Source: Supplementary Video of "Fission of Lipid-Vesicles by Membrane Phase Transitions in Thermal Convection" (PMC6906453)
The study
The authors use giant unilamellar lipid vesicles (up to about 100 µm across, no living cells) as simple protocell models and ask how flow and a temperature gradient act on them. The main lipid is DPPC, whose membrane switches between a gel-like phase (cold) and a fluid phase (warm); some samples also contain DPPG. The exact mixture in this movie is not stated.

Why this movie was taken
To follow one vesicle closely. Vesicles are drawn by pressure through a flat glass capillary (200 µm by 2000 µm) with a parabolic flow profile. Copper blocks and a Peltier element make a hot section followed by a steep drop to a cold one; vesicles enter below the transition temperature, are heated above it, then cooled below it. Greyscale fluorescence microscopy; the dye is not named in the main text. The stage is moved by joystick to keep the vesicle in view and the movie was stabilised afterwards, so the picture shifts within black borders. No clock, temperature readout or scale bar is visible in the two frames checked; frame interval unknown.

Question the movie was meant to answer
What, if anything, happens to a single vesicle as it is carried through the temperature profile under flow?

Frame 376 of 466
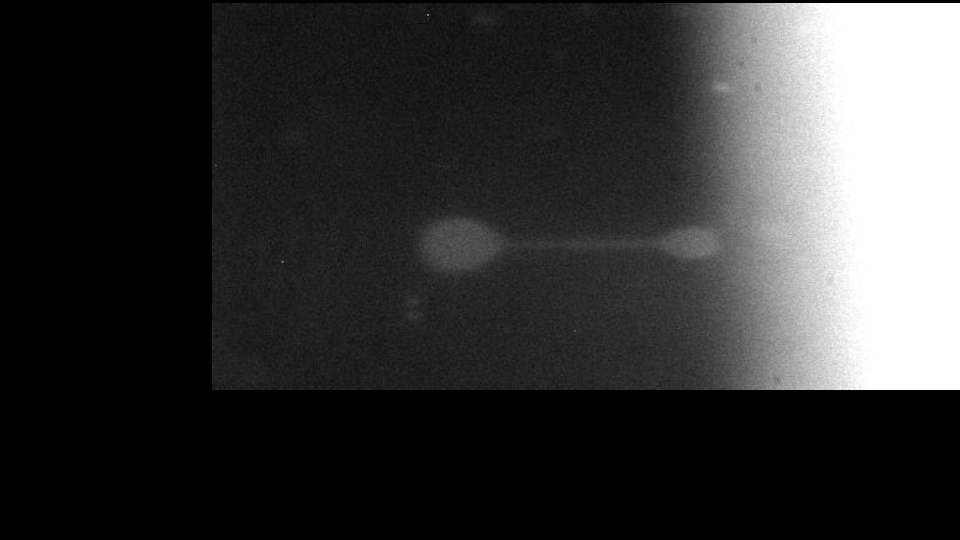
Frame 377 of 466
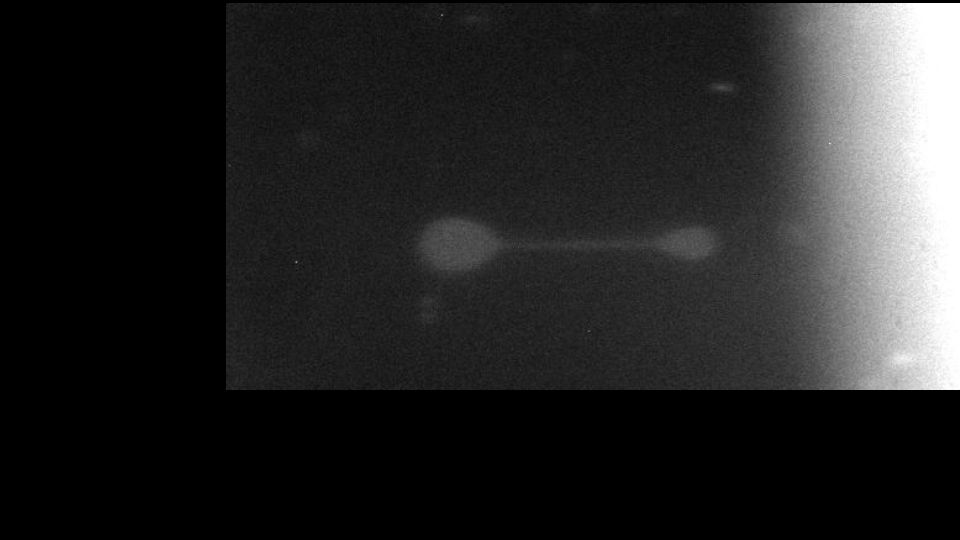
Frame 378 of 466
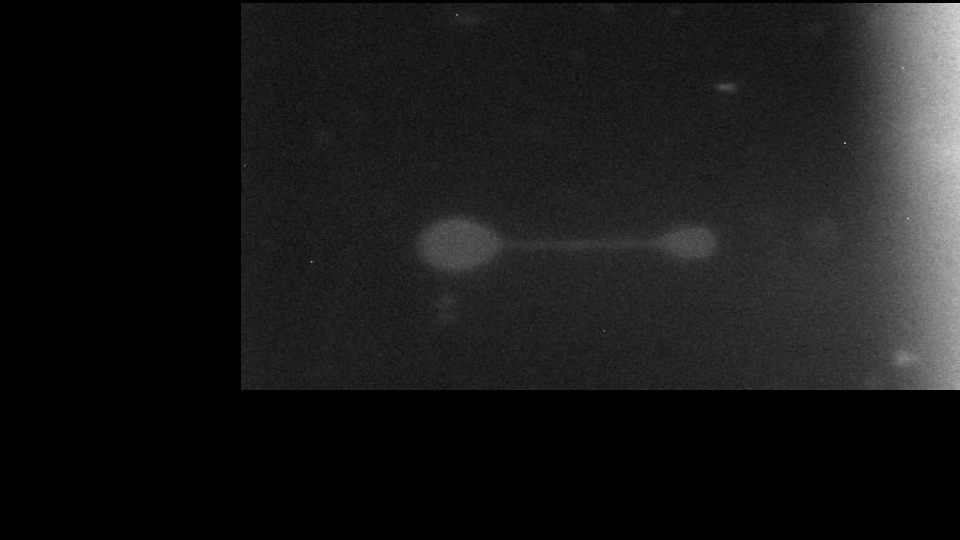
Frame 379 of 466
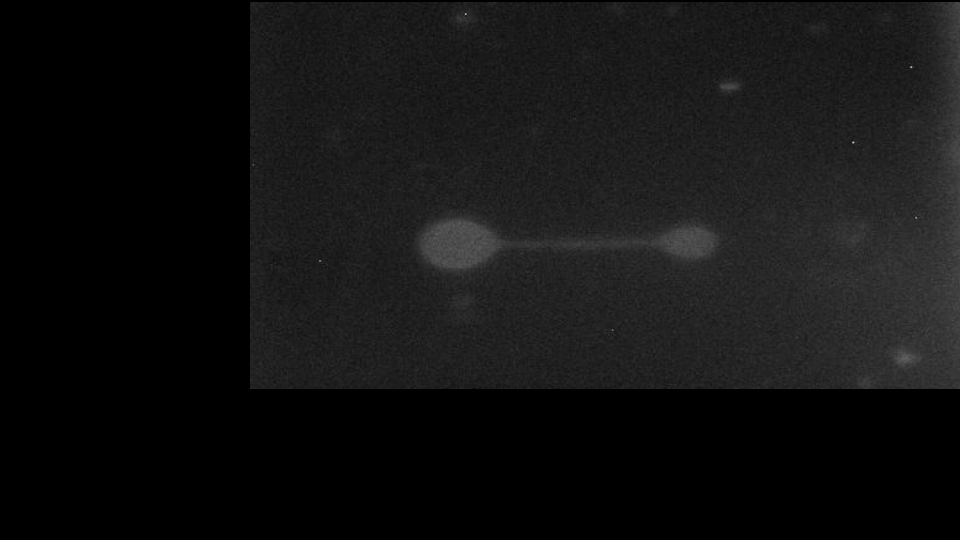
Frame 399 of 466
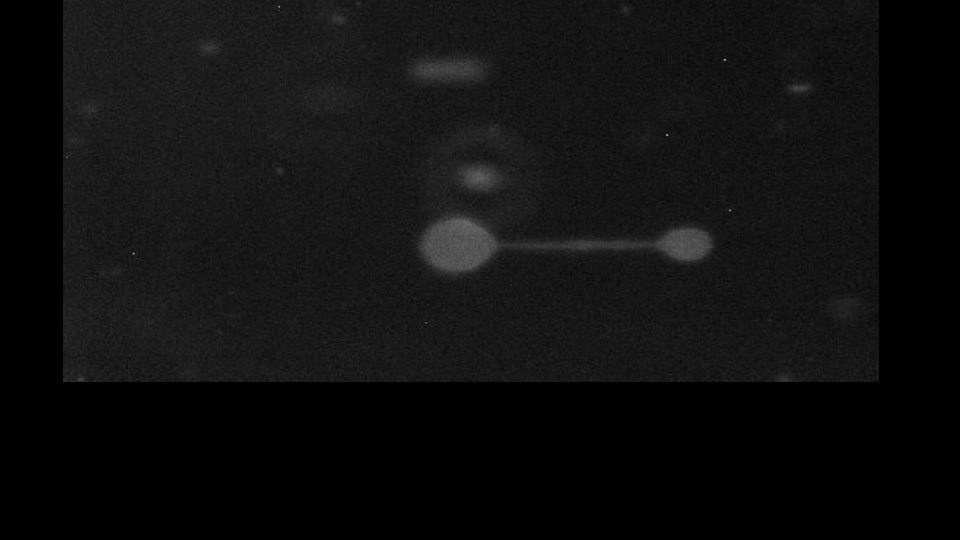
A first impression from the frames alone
A long-smooth tether pearls, and its beads run into the larger lobe instead of becoming satellites. Seen: the tether first thickens near its middle by about frame 394, then forms a row of beads that fuse down to one. At frame 412 the last bead sits much closer to the larger sphere, and by 416 it is gone. Known: raised tension can make membrane tubes pearl, and at equal tension pressure is higher in a smaller body. Inference: loss of spare area raises tension, starts pearling and drives bead contents to the lower-pressure lobe. This could clear the neck so that exactly two vesicles remain. The early mid-tether swelling suggests a defined starting site rather than uniform beading.

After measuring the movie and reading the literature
Beads on a breaking vesicle bridge join one side
In one stretched lipid vesicle that cooled and split, the thin bridge broke into beads, its visible link to the smaller half faded first, and the last bead was taken into the larger half.

What could not be tested comes first. This is one vesicle, one fission event, one movie. Nothing in it reads temperature or tension, and the larger lobe is probably also the front, first-cooled one. The cause of the bead's direction is therefore open.

What is seen is clear. In the hot section the tether is smooth. After the bright band passes (frames 364-378) a swelling grows on its middle-to-small side, earlier than the reader's frame 394 (a check hints at earlier still). At frames 402-403, as the larger lobe becomes round, the tether turns into about four beads, mostly some 40 px apart. Pearling of a tense lipid tube is established, and cooling of this membrane is expected to raise tension.

The beads then travel toward the larger lobe. The last two were followed and both merge with it, at about frames 407-409 and 414-416. The first two could not be followed. Peak heights do not double, so entry one by one fits at least as well as fusion into one.

The detail the reader missed is that both ends pull in tether. Until frame 408 the last bead nears the small lobe, to 18 px; from 409 it recedes. I added a control that subtracts the signal at the same distance on each lobe's far side. Thread signal on the small-lobe side falls from 15 to 5 to background at frames 409-411; on the other side it stays at 10-12 to frame 413. So the small-side link fades first. Several points weaken this: the large-side sample lies close to lobe and bead, the small lobe was slightly blurred at 406-407, and the bead reverses before the fading is complete. A thread too thin to see may persist. The fading may follow from the bead's motion rather than cause it.

The bead's signal does not fall before it merges, against contents draining by Laplace pressure. The source paper's own idea, flow of lipid and water toward the colder front section, remains a strong rival.

The paper does not discuss pearling, but its Figure 4a silhouettes draw a bead chain and a bump on a lobe. In Figure 4c-e, three of three other vesicles keep satellites or scraps. Clearing the neck to leave exactly two vesicles is one outcome, not the rule.

Verdict: an ordinary pearling event, partly drawn in the source. What is left as new is the order in which the two threads fade, in a single case.

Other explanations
1. Marangoni and dragged-water flow toward the colder front lobe (the source paper's mechanism). For: the paper predicts lipid and water flow from tether and rear to front; the bright band reaches the large lobe first (frames 364-377) and it rounds first. It would also explain a reversal that begins before the small-side thread is fully gone. Against as sole cause: the last bead nears the rear lobe until 408. About 0.3 as main cause.
2. Laplace pressure drives bead contents to the larger, lower-pressure lobe (first reader). For: direction. Against: a bead is smaller than either lobe, so at equal tension it should empty both ways, and its signal does not fall before merging. About 0.15.
3. External flow pushes the bead along. Against: beads stay attached and on axis. About 0.05.
4. Passing particles or image artefact: rejected, below 0.02.

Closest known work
Nearest: PMC6906453 (source, opened). Same: system, tension on cooling, flow toward the front section, bead and bump silhouettes in Fig. 4a. Left as new: the frame-by-frame bead tracks and the order in which the two threads fade, in 1 event.
PMC13627768 (passages opened): review citing Bar-Ziv and Moses 1994 for tension-driven pearling of lipid tubes; no cooling or scission order.
PMC3211838 (passages opened): lipid tube between two vesicles, cites the critical tension for pearling; static.
PMC11900186 (passages opened): sudden tension rise makes bulges at tube junctions; no absorption.
PMC9224789 (passages opened): division review; mentions light-driven pearling only.
The original pearling papers were not opened.

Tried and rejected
Passing-particle and duplicated-frame explanations; the sharp dot as a satellite (fixed camera position); draining of the last bead through an open neck (signal not falling before the merge); lobe halo as the source of the thread difference (mirror control); swelling as a permanent hot-state feature (with a check less clear). No absolute speeds or sizes: no scale bar or frame interval.

